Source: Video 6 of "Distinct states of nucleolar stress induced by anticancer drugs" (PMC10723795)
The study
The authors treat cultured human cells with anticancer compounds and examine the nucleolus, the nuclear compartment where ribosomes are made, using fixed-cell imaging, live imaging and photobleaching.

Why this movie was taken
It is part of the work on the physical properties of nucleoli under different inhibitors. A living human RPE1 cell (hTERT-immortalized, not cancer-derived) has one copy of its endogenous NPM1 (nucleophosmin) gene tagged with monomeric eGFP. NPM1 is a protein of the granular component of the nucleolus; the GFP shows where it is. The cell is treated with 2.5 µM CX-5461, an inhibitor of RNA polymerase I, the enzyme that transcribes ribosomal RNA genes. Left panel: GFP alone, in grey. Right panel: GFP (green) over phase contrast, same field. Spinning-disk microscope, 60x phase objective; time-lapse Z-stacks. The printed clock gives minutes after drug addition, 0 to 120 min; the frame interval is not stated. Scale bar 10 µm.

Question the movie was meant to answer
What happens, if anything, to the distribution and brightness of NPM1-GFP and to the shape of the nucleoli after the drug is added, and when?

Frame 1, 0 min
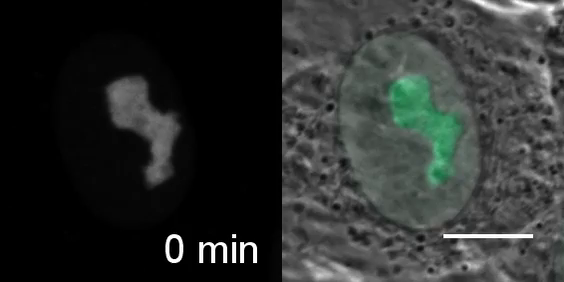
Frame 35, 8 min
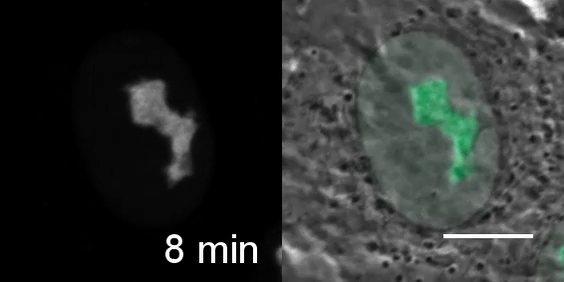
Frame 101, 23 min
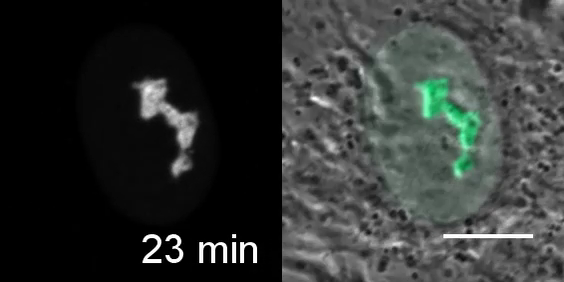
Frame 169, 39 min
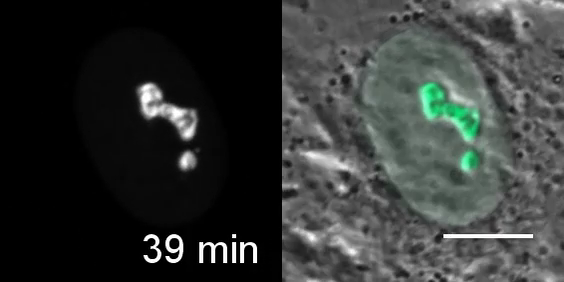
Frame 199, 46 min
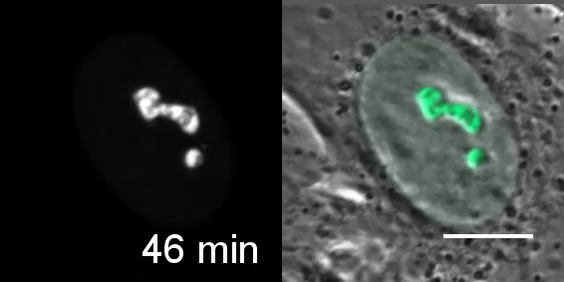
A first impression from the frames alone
The nucleolus shrinks with angular, spiked outlines for about half an hour, then switches to liquid-like rounding. Seen: by 8 min the area has fallen, but the upper lobe stays nearly rectangular and keeps a sharp spike until about 28-36 min. The outline then turns curved, and coalescence follows later. Established: a simple liquid droplet losing volume should round continuously. Inference: two processes separate in time. First comes contraction of a network still held by nascent rRNA, rDNA or chromatin. Later the granular component is freed to behave as a viscous fluid. The crossover could mark clearance of the last tethering pre-rRNA rather than the moment of Pol I inhibition. Alternatively, a very viscous liquid may simply relax late.

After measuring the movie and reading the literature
Drug-treated nucleoli shrink first, round up later
In three of three cells filmed after ribosomal RNA synthesis was blocked, the nucleolus lost over a third of its outline area in 20-30 minutes before it began to round up; in one of the three it first became thinner and spikier.

The cause of what follows is untested: these movies carry no RNA, chromatin or mobility readout, no 3D shape and no vehicle control.

Blocking ribosomal RNA synthesis is known to make nucleoli small and round. The first reader noticed that the two changes do not run together. In 3 of 3 CX-5461 cells, measurement agrees.

In the NPM1-GFP cell the outline lost 46% of its area in 25 min. Its perimeter barely changed over the first 20 min and its width fell from 3.05 to 1.72 um. It became less compact, not rounder: perimeter over that of an equal-area circle rose from 1.41 to about 1.8 at 23 min, then fell to 1.42 by 95-100 min, with a breakpoint at 21.5-22 min at three thresholds. A naive circularity trace jumps at 25-35 min only because a lobe pinches off. The upper lobe alone shows the same course, and its spike emerges during shrinkage instead of being retained.

The nucleolin cell keeps constant compactness until about 29 min while shrinking by over a third. In the UBF cell, phase contrast puts rounding at about 31 min at two of three thresholds, after area has nearly halved. Only the NPM1 cell, 1 of 3, clearly becomes more irregular first. Two flavopiridol cells fragment instead.

What could this mean? Moving the time-0 outline of the NPM1 cell inward uniformly, with no rounding, reproduces the first 10 min (1.52 against 1.54) but not 22 min (1.62 against 1.79). So early on, loss of material from a slowly relaxing body suffices; later there is extra irregularity, which pinning could cause. Yet the spike tip was not fixed: it moved with the body at 6-16 min. Shrinkage slows before or around rounding in two cells, as a passive viscous liquid would allow, but not in the third. UBF spots gather just before rounding in the one cell where they can be seen. I put pinned deflation then release at about 40% and a passive slow liquid at about 40%. Network contraction is not required.

The paper says nucleoli shrink and round, and Fig 6D shows this cell still angular at 15 and 30 min without comment. Snyers et al., the nearest paper, place the shape change at 15-30 min with the same drug. Riback et al. attribute irregular shape to fixed transcription sites and entangled rRNA; Tchelidze et al. describe UBF spots approaching before fusing. What is left as new is the separated time courses in three cells and the early rise in irregularity in one.

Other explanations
1. Passive slow liquid, about 40%, as likely as the preferred reading: boundary retreat outpaces relaxation of a viscous droplet, then relaxation wins as shrinkage slows. For: slow nucleolar fusion, hours, in untreated cells; erosion fits video 6 for 10 min; shrinkage slows before or around rounding in 2 of 3 cells (video 6: 1.27 -> 0.61 -> 0.47 um2/min; video 2). Against: excess irregularity at 14-24 min in video 6; no slowing in video 1, although an arm retracting can itself reduce projected area.
2. The tether, if any, is rim chromatin/Ki-67 rather than rRNA or FCs. A version of the preferred reading; cannot be separated here.
3. Drug entry or decay lag alone, under 10%: in video 6 area falls from the first minutes. Video 1 does have a lag of about 8 min.
4. Imaging artefact, about 10%: maximum projection, thresholding, pinch-off, rotation or tilt. Against: holds at three thresholds, with all fragments summed, on the upper lobe alone, before saturation, and in phase contrast of another cell. Tilt in z cannot be excluded.

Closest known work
Nearest: PMC9385865 (Snyers 2022), opened, keyword passages: CX-5461 live HeLa; nucleoli become smaller, compact and roundish, apparent after 15-20 min (Discussion: 20-30 min). Same drug and similar delay. Left as new: separate area and shape time courses, showing shrinkage first in 3 cells, and a rise in irregularity in 1. Its figures and movies were not viewed.
PMC11089468 (Riback), opened in passages: asphericity from fixed FC sources and an entangled rRNA gel; rounding after ActD for 4 h. Same candidate mechanism; the passages read give an endpoint, not the first 30 min.
PMC5708645 (Tchelidze 2017), opened in passages: ActD; irregular nucleoli become spherical and lose half their volume; UBF spots first approach, later fuse. Over hours.
PMC6879204 (Caragine 2019), opened in passages: slow coalescence; rougher outlines after ATP depletion, alpha-amanitin, flavopiridol.
PMC13144362 (Ki-67, 2026), opened in passages: chromatin anchoring keeps nucleoli irregular.
PMC13743745 (EMBO Rep 2026), opened in passages: circularity rises as nascent rRNA declines, fixed cells.
PMC10630424: listing only.

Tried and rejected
Fixed spike tip: withdrawn on rechecking a check, since tip and body moved together at 6-16 min. Overshoot of tips beyond the eroded shape: not used, alignment-sensitive. Circularity of the largest object: false jump from pinch-off. Corner curvature: noisy, and late values rise because the object is small. Integrated GFP as protein mass: rejected, images are maximum projections and later saturate. First segmentation of video 2 failed where UBF spots punched holes (fits there gave 22.5, 39 and 43 min with very wide intervals); redone, some dropouts remain and no bootstrap interval was computed. Watershed lobe split failed; replaced by a fixed cut. Contracting network for 0-10 min: not needed.

